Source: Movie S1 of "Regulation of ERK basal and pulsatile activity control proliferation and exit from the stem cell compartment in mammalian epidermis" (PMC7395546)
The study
The authors live-image ERK activity in individual primary human neonatal keratinocytes in culture, and in mouse skin, and ask how it relates to stem cell state, division and differentiation.

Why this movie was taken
It is part of the basic description of ERK activity in growing colonies, with no drug or knockdown stated. Keratinocytes carry EKAR-EVnls, a nuclear FRET biosensor for ERK, so each coloured spot is a keratinocyte nucleus. They were cultured for 5 days on a layer of inactivated mouse J2-3T3 feeder cells, which were not given the sensor. Colour indicates ERK activity (FRET/CFP ratio); no colour scale is printed in the frames, and warmer colours presumably mean higher activity. Single panel, laser scanning confocal, 20x objective. The field is 624 x 624 µm (about 1.2 µm per pixel). One frame every 5 min; the printed clock (h:min) runs from 00:00 to 11:25. No scale bar.

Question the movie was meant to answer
How does ERK activity in individual keratinocytes of a colony behave over several hours, and how does it compare between cells?

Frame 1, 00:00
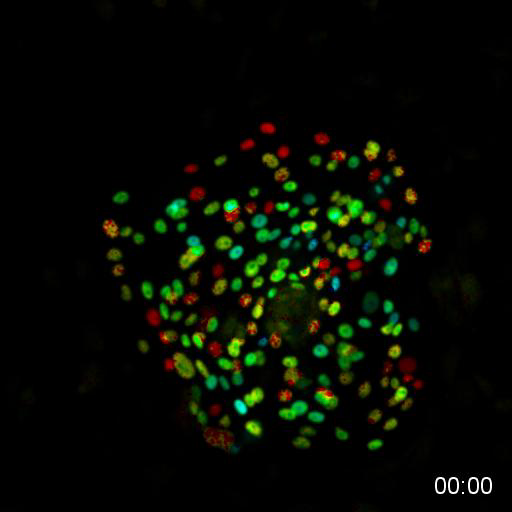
A young colony of human keratinocytes is growing among feeder cells, and at this instant its members differ sharply in ERK activity. Growth factors such as EGF-family ligands, from the medium and from neighbouring cells, activate EGFR and drive the Ras-Raf-MEK-ERK cascade. Active ERK enters the nucleus and phosphorylates EKAR-EVnls, whose change in shape raises FRET; phosphatases reverse this, and sensors of this family have been shown to return to baseline when MEK is blocked (PMC3926607), so the ratio can follow ERK both up and down. In other epithelia, ERK often fires in pulses, sometimes passed between neighbours, and its level and timing influence proliferation and differentiation. The movie asks which behaviour each keratinocyte shows.

Here about 170 resolvable nuclei form a patch about 400 µm across; the unlabelled feeders around it stay almost dark. Most cells have low or intermediate ratios, but high-ratio nuclei lie directly beside low ones, so a shared medium does not impose one ERK level. About 28% of nuclei within 30 µm of the edge are high, against about 7% deep inside. Speckled nuclei are as bright as the others, so they probably sit near the step to the high level rather than being weakly expressing. A few nuclei are much larger; those that are also dim could be mitotic cells, whose sensor spreads after nuclear envelope breakdown. A diffuse patch near the centre is possibly a differentiating cell above the focal plane. One frame cannot separate brief pulses from lasting differences between cells.

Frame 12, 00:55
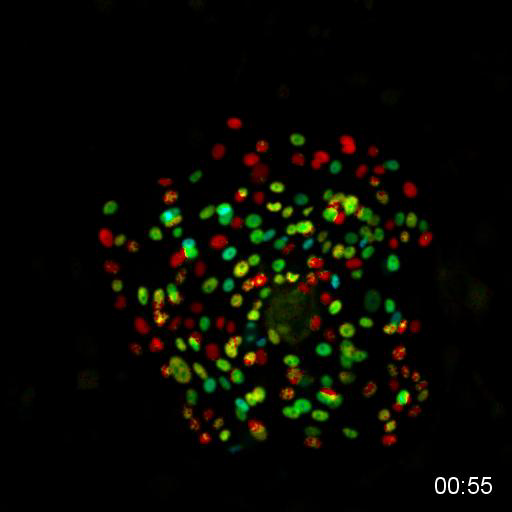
Keratinocytes across the colony raise ERK in the first half hour, on top of changes made cell by cell. High-ratio nuclei increase from about 15% to 35% by 00:35, both at the rim (from 28% to about 55%) and deep inside (from 7% to about 30%), and then level off. So broad a rise suggests a shared input, perhaps fresh ligand or the disturbance of starting the imaging, though nothing here identifies it. No wave is evident, and low cells remain beside high ones.

Individual timing is still clear: a rim cell climbs to a high ratio by 00:30, then falls within about 5 min, as expected when phosphatases outpace MEK, while a left-interior cell rises by about 00:35 and stays high.

The colony also shears. Cells of the upper rim stream about 25 µm along the edge and left-rim cells follow it round by about 10 µm, while the right and lower rims hardly move.

Beside the persistent central patch, an enlarged, dim, high-ratio cell gives way to two dim, low-ratio nuclei, probably daughters, and another pair forms at the lower rim. Mitotic ratios need caution, since Cdk1 can probably also phosphorylate EKAR-type sensors.

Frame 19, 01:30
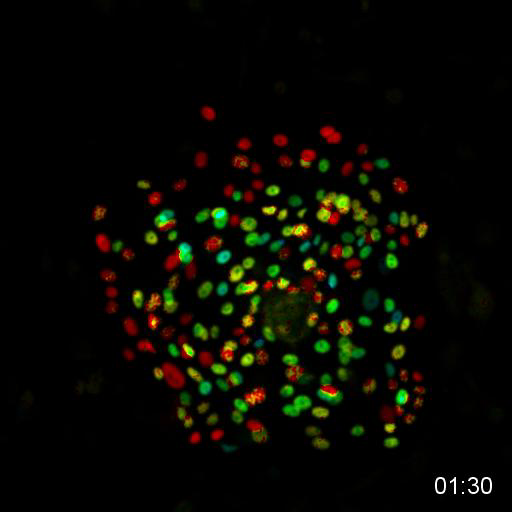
Individual keratinocytes complete whole ERK cycles in this interval, while others switch on and stay on. One upper-rim cell, high at 00:55, is low at 01:05–01:15, rising at 01:20 and high by 01:25, so the pathway can switch off and refire within about 25 min. Another rim cell climbs over a similar time, and a very large lower-left nucleus rises by 01:05 and largely stays high. Many interior cells remain low. Nuclei passing between intermediate and high often look speckled, so speckling marks a transition rather than a separate state.

Near the upper rim, an enlarged, dim, high-ratio cell divides: its ratio drops at 01:00–01:05, two dim, low-ratio daughters separate by 01:10, and both are high by 01:30. The pair beside the central patch also rises. Daughters probably reactivate ERK as they re-enter G1 and respread, though loss of mitotic Cdk1 activity and nuclear reassembly could affect the early ratios.

Upper-rim cells keep streaming along the edge, by another 15–20 µm, while the right and lower rims stay nearly still, so neighbouring regions slide past each other.

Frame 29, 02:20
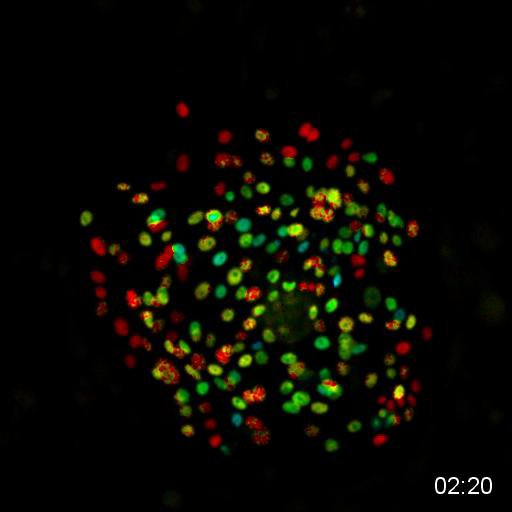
Some upper-rim cells now end long ERK-high periods, and the decline involves neighbours, so inactivation can be locally coordinated. Several adjacent cells just behind and along the middle of that edge stay high until about 01:55, then slip through speckled to intermediate or low ratios by 02:20. Falling shared ligand or changing traction could do this, but so could independent pulses ending by chance; the outermost cells nearby stay high. A left-interior cell also winds down over roughly 25 min, more slowly than the earlier 5-min drop, and the very large lower-left nucleus falls to a mixed ratio after about an hour high. Other cells hold steady, including touching high and low pairs.

Beside the central patch, an enlarged, dim, high-ratio cell becomes mixed at 01:35 and diffuse and low by 01:40, then leaves small nuclei that are high by 02:00–02:05: probably another division with quick ERK recovery. The ratio collapses just as two halves appear, which fits loss of Cdk1 activity at anaphase as well as a real fall in ERK; this event alone cannot tell them apart. A dim, low-ratio nucleus right of the patch persists throughout, so dimness alone does not indicate mitosis.

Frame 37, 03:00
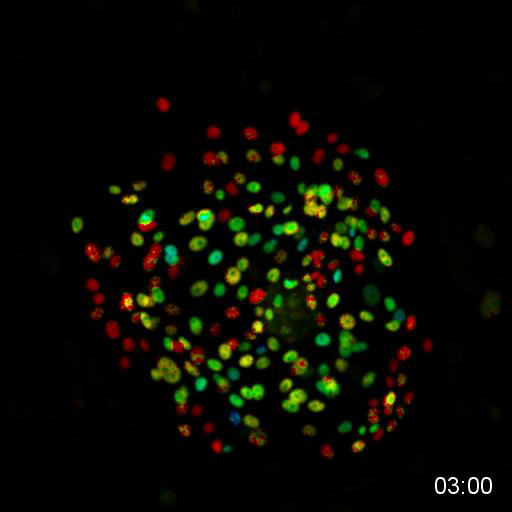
Individual keratinocytes now show clearly resolved ERK pulses against neighbours that hold their level. One upper-interior cell climbs from an intermediate ratio at 02:20 to a peak near 02:45, then drops to intermediate by 02:55 and lower still by 03:00, a pulse of roughly half an hour. Its neighbours do not visibly rise in sequence, so no spreading wave is seen. Three small cells at the upper-left rim change much faster: they step between high and low or intermediate ratios in almost every frame, often out of step. One is low at 02:25, mixed at 02:30, low again until 02:40 and high at 02:45. Pulse timing is thus probably set largely within each cell, by negative feedback on EGFR–Ras–MEK signalling, or by very local ligand, and the fastest changes are at the limit of the 5-min sampling.

The very large lower-left nucleus settles to an intermediate ratio. By contrast, several outermost upper cells remain high while they move on along the rim by another 15 µm or so, and touching high and low pairs persist on the left. Sustained differences therefore coexist with pulsing.

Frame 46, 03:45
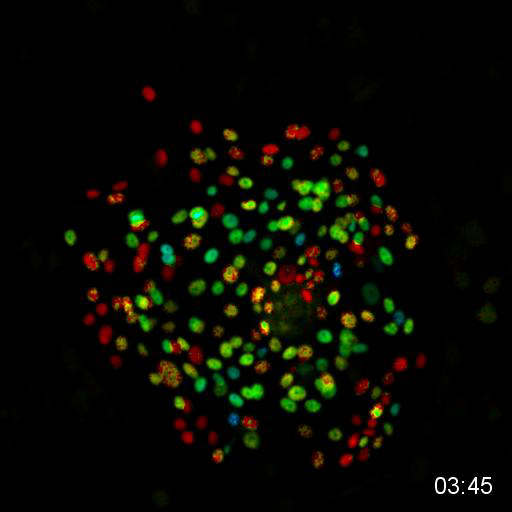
Two touching keratinocyte nuclei at the upper rim now switch ERK together and fast: high at 03:00, intermediate at 03:10, high at 03:15, intermediate at 03:20, then mostly high from 03:30. This synchrony contrasts with the out-of-step cells noted earlier. Shared local ligand or recent sisterhood could explain it, or these may be two nuclei in one cell. Nearby rim cells do not all follow, so a colony-wide signal is unlikely.

Elsewhere, several crowded upper-right interior cells fall to low ratios by about 03:30 and stay there. The three small upper-left rim cells move outward by roughly 15–25 µm; two keep flipping between high and low within 5–10 min and all are high or mixed at 03:45. Moving out could raise ERK through traction, but fluctuations this fast make the end point a poor measure, and these frames cannot show causality.

Beside the central patch, a low-ratio, crescent-shaped nucleus is replaced by high-ratio signal at 03:30 and an enlarged, dim, high-ratio body by 03:35. This resembles the earlier dividing cells before their ratio fell, though overlap by a neighbour or a dying cell remains possible. The left high–low neighbours persist.

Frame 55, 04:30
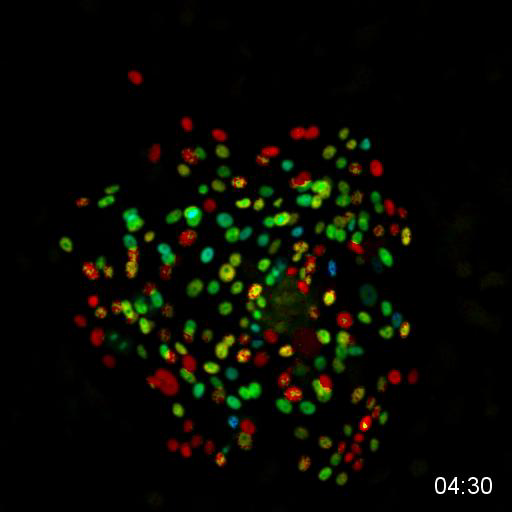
Several keratinocytes now divide at nearly the same time, and each shows the same sensor sequence. Beside the central patch, the enlarged, dim, high-ratio body from the last interval turns speckled at 04:15, diffuse and low by 04:20, and a faint low-ratio pair by 04:30, so it was dividing rather than dying. A second cell along the patch goes from compact and high at 03:50 to a low-ratio pair by 04:20, and a left-rim cell makes a similar pair by 04:30. A further enlarged, high-ratio cell below the patch probably follows. The dim, high phase lasts about 15–25 min in most, but about 40 min in the first. Because it ends just as daughters separate, Cdk1 may well drive it, falling as cyclin B is destroyed; it should not be read as an ERK pulse.

Among interphase cells, the very large lower-left nucleus rises again and stays high from 04:00. The touching upper-rim pair dips and recovers together again, over about 20–25 min. Of the three upper-left cells that moved outward, one goes low by about 04:10 and stays low, while the other two keep alternating every 5–15 min, weakening a simple link between outward movement and lasting ERK activity.

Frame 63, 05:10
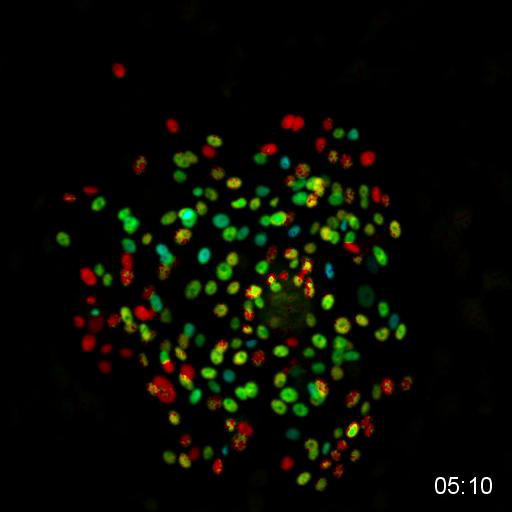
The newly divided keratinocytes return quickly to a high sensor ratio, but presumed sisters often do so at different times. Along the left of the central patch, the pair seen at 04:20 is high by 04:45, and the left-rim pair is high by 04:50, roughly 20–25 min after the daughters appeared. Of the slower-dividing cell's pair at the top of the patch, one seems high by 04:55 while the other stays low. The enlarged cell below the patch, as predicted, turns speckled at 04:35 and low by 04:40; one of its two small daughters is high by 05:05 while the other is still low at 05:10. Another left-rim cell is enlarged, dim and high at 04:40 and low by 05:00, and at 05:10 only one of its daughters is high. With cyclin B already destroyed, this second rise is better explained by renewed ERK signalling than by Cdk1, probably as daughters respread.

At the lower-left rim, several adjacent cells that were uniformly high diverge by 05:10: some fall to intermediate or low ratios while others stay high. Shared ligand loss alone would not predict that split. Two outlying upper-left cells keep alternating between high and low, while their neighbour stays low, which supports cell-specific timing. The very large lower-left nucleus and the touching upper-rim pair stay high.

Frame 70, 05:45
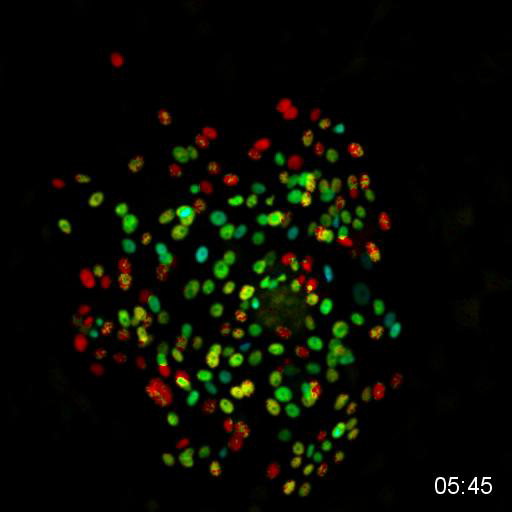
ERK activity now moves in opposite directions in different local groups of keratinocytes, so no colony-wide signal sets it. Several crowded cells near the lower-right rim fall from high or mixed ratios to intermediate or low by 05:45, although a nearby outer cell stays high. On the right rim, two near neighbours rise instead, one by about 05:20 and the other about 15 min later. That lag could reflect local ligand passing between them, but one pair cannot exclude independent pulses. An upper-interior cell also switches on by 05:15 and stays high.

Small nuclei along the upper edge of the central patch, some probably recent daughters, drop low by about 05:35 while cells just beside them become or stay high. If so, post-mitotic ERK reactivation can be transient, perhaps limited by negative feedback.

At the left rim, the lagging sister of the last division turns high by 05:20, about 10 min or more after the other. Two near neighbours there are now in mitosis: one enlarged, dim, high-ratio cell turns low by 05:35 and leaves two small, low-ratio nuclei by 05:40, while the next, enlarged by 05:25, becomes mixed only at 05:45. Part of the mixed ratio in this cluster therefore reflects division rather than interphase pulses. The touching upper-rim pair and very large lower-left nucleus remain largely high.

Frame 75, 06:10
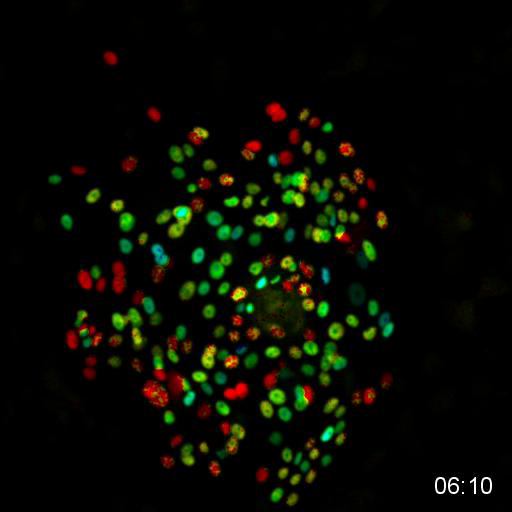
A small cluster of interior keratinocytes below the central patch now activates ERK almost in sequence, the best candidate so far for local spread. Two adjacent cells switch from intermediate to high between 05:45 and 05:55 and stay high. Two neighbours about 40 µm toward the right rim follow by 06:00, and another cell nearer the patch begins rising by about 06:05. In mouse epidermis, ERK activation can spread from cell to cell through shed EGFR ligands, at about 1.5 µm/min (PMC4337632), and this could be a short-range version. Yet 40 µm in 5–10 min would be several times faster, and several cells in between stay low, so receptivity must differ, or the timing is chance. Of the two followers, one stays high while the other is back to intermediate by 06:10.

At the upper-left edge, two outlying cells fluctuate out of step: as one falls low, the other drops and refires within about 10 min. The very large lower-left nucleus dips around 06:00–06:05, then partly recovers. Beside it, an enlarged, dim, high-ratio body appears, possibly a cell in mitosis. At the left rim, the last dividing cell is low by 05:55, leaving several small, low-ratio daughters among high neighbours.

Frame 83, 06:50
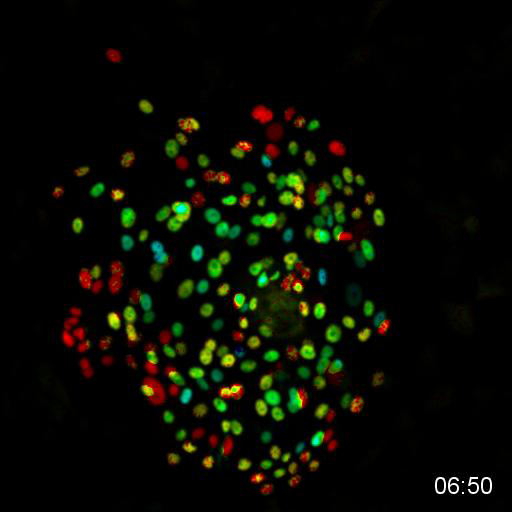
Neighbouring keratinocytes now change out of step while ERK moves in opposite directions in different stretches of the rim. One upper-interior cell, high at 06:15, dips at 06:25–06:30 and is high again at 06:35. A near neighbour is mixed at 06:25, low by 06:30–06:35 and high at 06:45; by 06:50 it is enlarged and dim, so its second rise is better read as entry into mitosis than as another ERK cycle. Only the first cell is thus a clear interphase refire.

Several upper-right rim cells fall to intermediate or low ratios, while several along the lower-right rim rise by 06:50, reversing the decline noted there earlier. The mixed left-rim cluster becomes almost uniformly high by 06:45, largely because its low-ratio daughters of recent divisions recover, so this need not mean a regional ligand signal.

The two adjacent cells below the central patch start to decline by 06:50 after nearly an hour high, and one follower has also dropped; the suggested spread did not broaden.

The dim body beside the very large lower-left nucleus turns mixed at 06:20 and low by 06:25, as in earlier divisions. Below the touching upper-rim pair, a compact high-ratio nucleus becomes enlarged and dim by 06:40–06:45, probably also entering mitosis.

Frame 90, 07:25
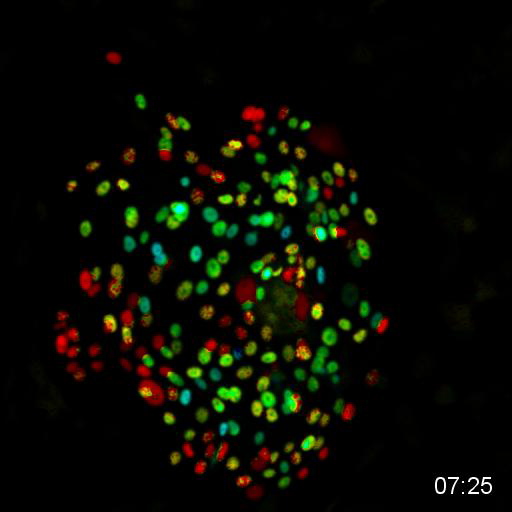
Several keratinocytes enter mitosis close together, and the sensor behaviour suggests that nuclear envelope breakdown produces the enlarged, dim, high-ratio bodies. Left of the central patch, one replaces a compact nucleus by 07:15; right of it, a nucleus goes high by 07:10–07:15, then expands by 07:20. An upper-right rim nucleus still compact at 07:20 gives way to a faint body about 40 µm across by 07:25, and another appears at the lower rim. Such abrupt dilution fits sensor spilling into the cytoplasm. The jump in ratio as two patch cells enter mitosis again favours Cdk1 over an ERK pulse, although the upper-right rim cell had been high well before.

The two upper cells that enlarged in the last interval finish. The one below the touching upper-rim pair turns low by 07:10 and leaves two small nuclei. By 07:25 one is high, the other low, so presumed sisters can restart ERK at different times. The upper-interior one turns mixed at 07:15 and low by 07:20.

Meanwhile the two adjacent cells below the patch complete their decline to intermediate, ending a sustained pulse, while the lower-left rim and very large nucleus stay mostly high.

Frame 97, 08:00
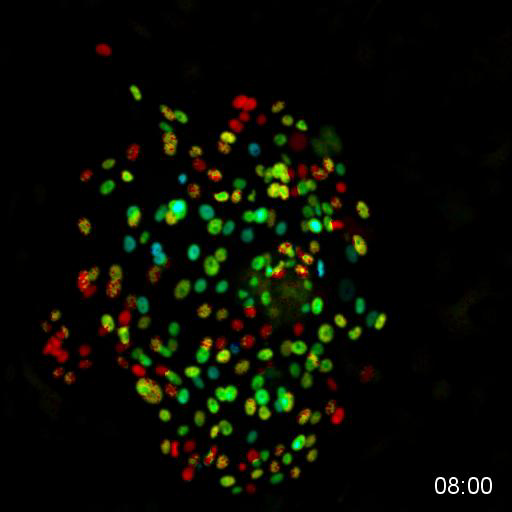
The keratinocytes that entered mitosis together now leave it, and their sensor signal stays high for a similar time in each: about 20–30 min from dim expansion to the drop. Right of the central patch the high-ratio body is gone by 07:40. The one on the left is speckled then, and diffuse and low by 07:45. The upper-right rim cell drops only between 07:50 and 08:00. Most earlier divisions fit this range, with extremes of about 15 and 40 min. Such timing, against the far more variable interphase pulses, fits Cdk1 activity ending at anaphase as cyclin B is destroyed. Small low-ratio nuclei beside the patch are probably daughters. Next to the rim cell, a neighbour goes high by 07:30 and is enlarged and dim by 07:50, probably the next division.

Just inward from these dividing cells, several crowded interphase cells rise between 07:30 and 07:40, and many stay high or mixed. Local ligand or mechanical disturbance from rounding neighbours could contribute, but no ordered wave is evident. The very large lower-left nucleus falls to intermediate by 07:50–07:55, ending another long high period.

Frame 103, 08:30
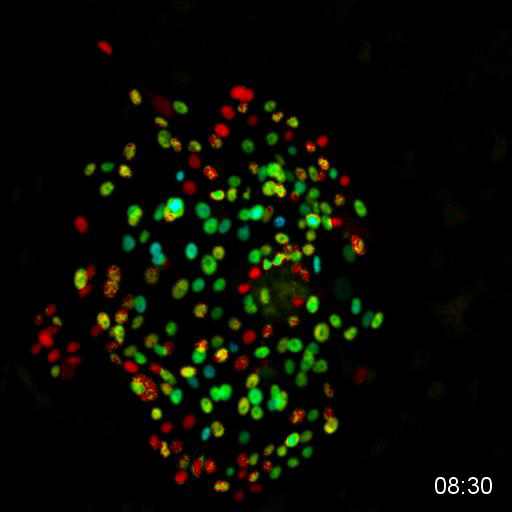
The newly divided keratinocytes switch back to a high sensor ratio, and some do it within a single 5-min step. Just left of the central patch, two small nuclei, probably daughters of the earlier division, are low at 08:00 and high by 08:05, then stay high. One to the right follows by about 08:10. At the upper-right rim, the diffuse, low-ratio body condenses into small, low nuclei by 08:10, and likely daughters are high or mixed by 08:25. Such abrupt return suggests rapid ERK reactivation once the nucleus reforms, although sensor re-import could sharpen it. The neighbouring mitotic cell also loses its high ratio by 08:10, and a new enlarged, dim, high-ratio cell appears at the upper-left edge by 08:20.

In interphase, the very large lower-left nucleus refires: it climbs from 08:05, is high at 08:15–08:25 and falls again by 08:30, a shorter pulse than its earlier ones. A lower-right rim cell alternates between high and intermediate faster still, near the sampling limit.

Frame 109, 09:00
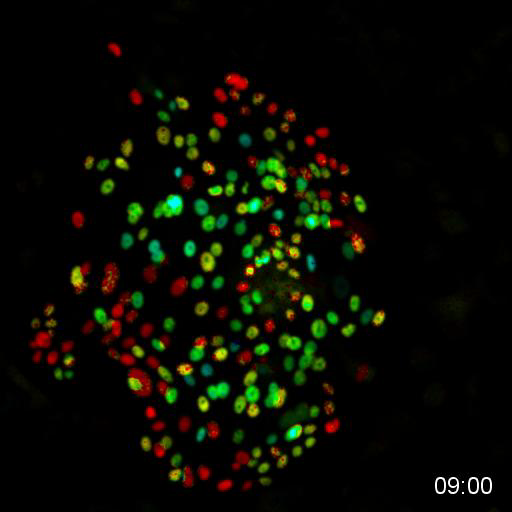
A loose group of left-interior keratinocytes raises ERK almost together. Around 10 cells across roughly 100 µm go from intermediate or mixed to high by 09:00, several, including one large nucleus, within the last 5 min. Such near-simultaneity suggests a shared local input, perhaps EGFR ligand or stretch, rather than cell-to-cell relay, although 5-min sampling could miss a fast wave. Low cells remain among them, so responsiveness still differs. The very large lower-left nucleus also refires, while an upper-left interior cell drops from high to intermediate in that same last step, again arguing against a colony-wide signal.

Two divisions support the regular mitotic timing. Near the lower-right rim, a cell is enlarged, dim and high by 08:35, mixed at 08:55 and diffuse and low at 09:00. The upper-left edge cell turns mixed at 08:45 and low at 08:50, then leaves two small, low-ratio daughters by 08:55. Both high phases last about 20–30 min, consistent with Cdk1 activity ending at anaphase.

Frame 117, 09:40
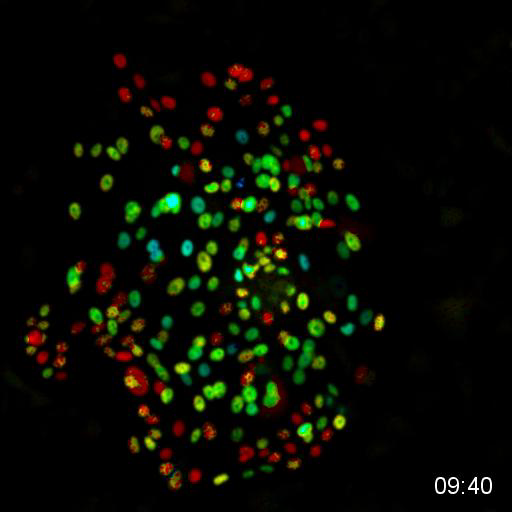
A keratinocyte near the upper centre probably dies, and its immediate neighbours briefly activate ERK. Its nucleus has been unusually small and irregular for hours, as if already shrunken; now its ratio falls from 09:30, is very low by 09:35, and the nucleus starts to break into fragments by 09:40. Two adjacent cells within about 25 µm, intermediate at 09:25, are high at 09:35; one is back to intermediate by 09:40 and the other is mixed. In other epithelia, apoptotic cells trigger ERK waves in their neighbours that depend on EGFR (PMC9499537). One event here cannot exclude chance.

The left-interior collective rise proves short: most of its cells, including the large nucleus, fall to intermediate or low by 09:05, in keeping with a transient shared input and fast dephosphorylation.

The upper-left daughters reactivate separately, one by 09:05 and the other between 09:15 and 09:20, so ERK restart is set within each sister. Two more high-ratio cells become enlarged and dim, by 09:25 in the upper-left interior and by 09:30 near the upper-right rim, probably entering mitosis.

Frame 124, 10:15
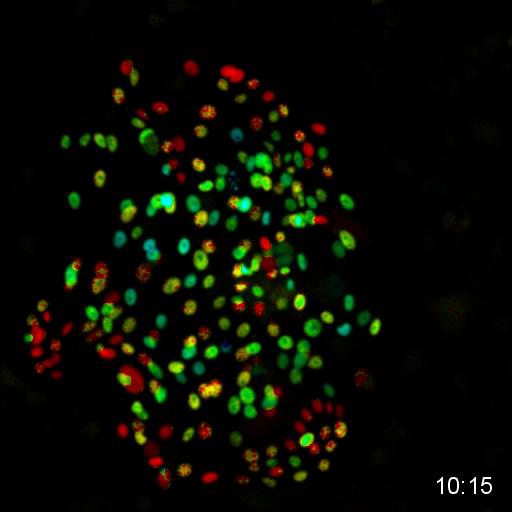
The two mitoses seen at 09:40 finish on schedule, and new ones begin. The upper-left interior cell turns mixed by 09:45 and low by 09:50, and the upper-right rim cell is diffuse and low by 10:00, about 25–30 min after enlarging. The new upper-left daughters again restart separately: one is high by 10:00, its sister not until about 10:10.

At the central patch, several nuclei rise by 09:50 and two adjacent, enlarged, dim, high-ratio bodies appear by 10:00. One is diffuse and low by 10:15 while its neighbour stays high, so each cell probably runs its own Cdk1 clock. A cell near the upper-left edge follows a similar course, and another enlarges at the lower-left rim by 10:10.

Interphase ERK rises regionally in the lower-left outlying cluster and along the lower-right rim, while bottom-edge cells remain mixed, so local ligand or traction may bias activity. The very large lower-left nucleus dips to intermediate at about 09:55 and is high again by 10:15.

The dying cell's fragments scatter and stay very low. At 10:15 one close neighbour is low or intermediate and the other mixed; no lasting ring of activity follows.

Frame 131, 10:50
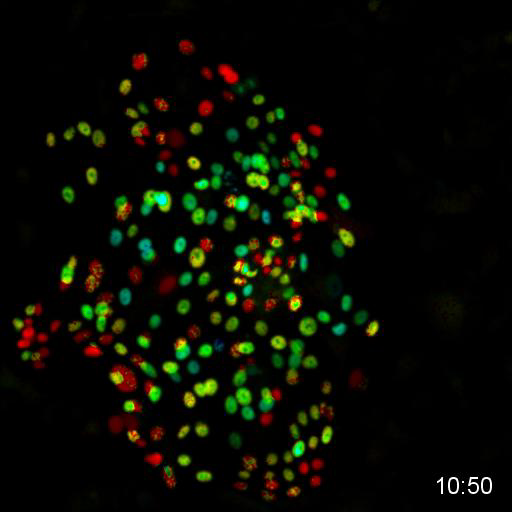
The keratinocytes around the central patch complete their staggered divisions and restart ERK, while a left-interior cell shows what precedes mitosis. Its large nucleus stays intermediate until 10:30, becomes mixed by 10:40, and is enlarged, dim and high at 10:50. The ratio therefore climbs while the nucleus is still intact, probably from Cdk1 activity building in prophase, although a preceding ERK rise could look the same.

The high-ratio body left at the patch turns speckled at 10:20 and low by 10:25. Small nuclei there, probably daughters of both divisions, are largely high or mixed by 10:40, repeating the quick recovery. Beside the touching upper-rim pair, another cell is dim and high by 10:25 and leaves two faint, low-ratio daughters by 10:50.

In interphase, the high cluster along the lower-right rim falls mostly to intermediate by 10:50, yet several cells just below it become high. Regional activation is thus transient and shifts between neighbouring groups, rather than marking fixed ERK-high territory.

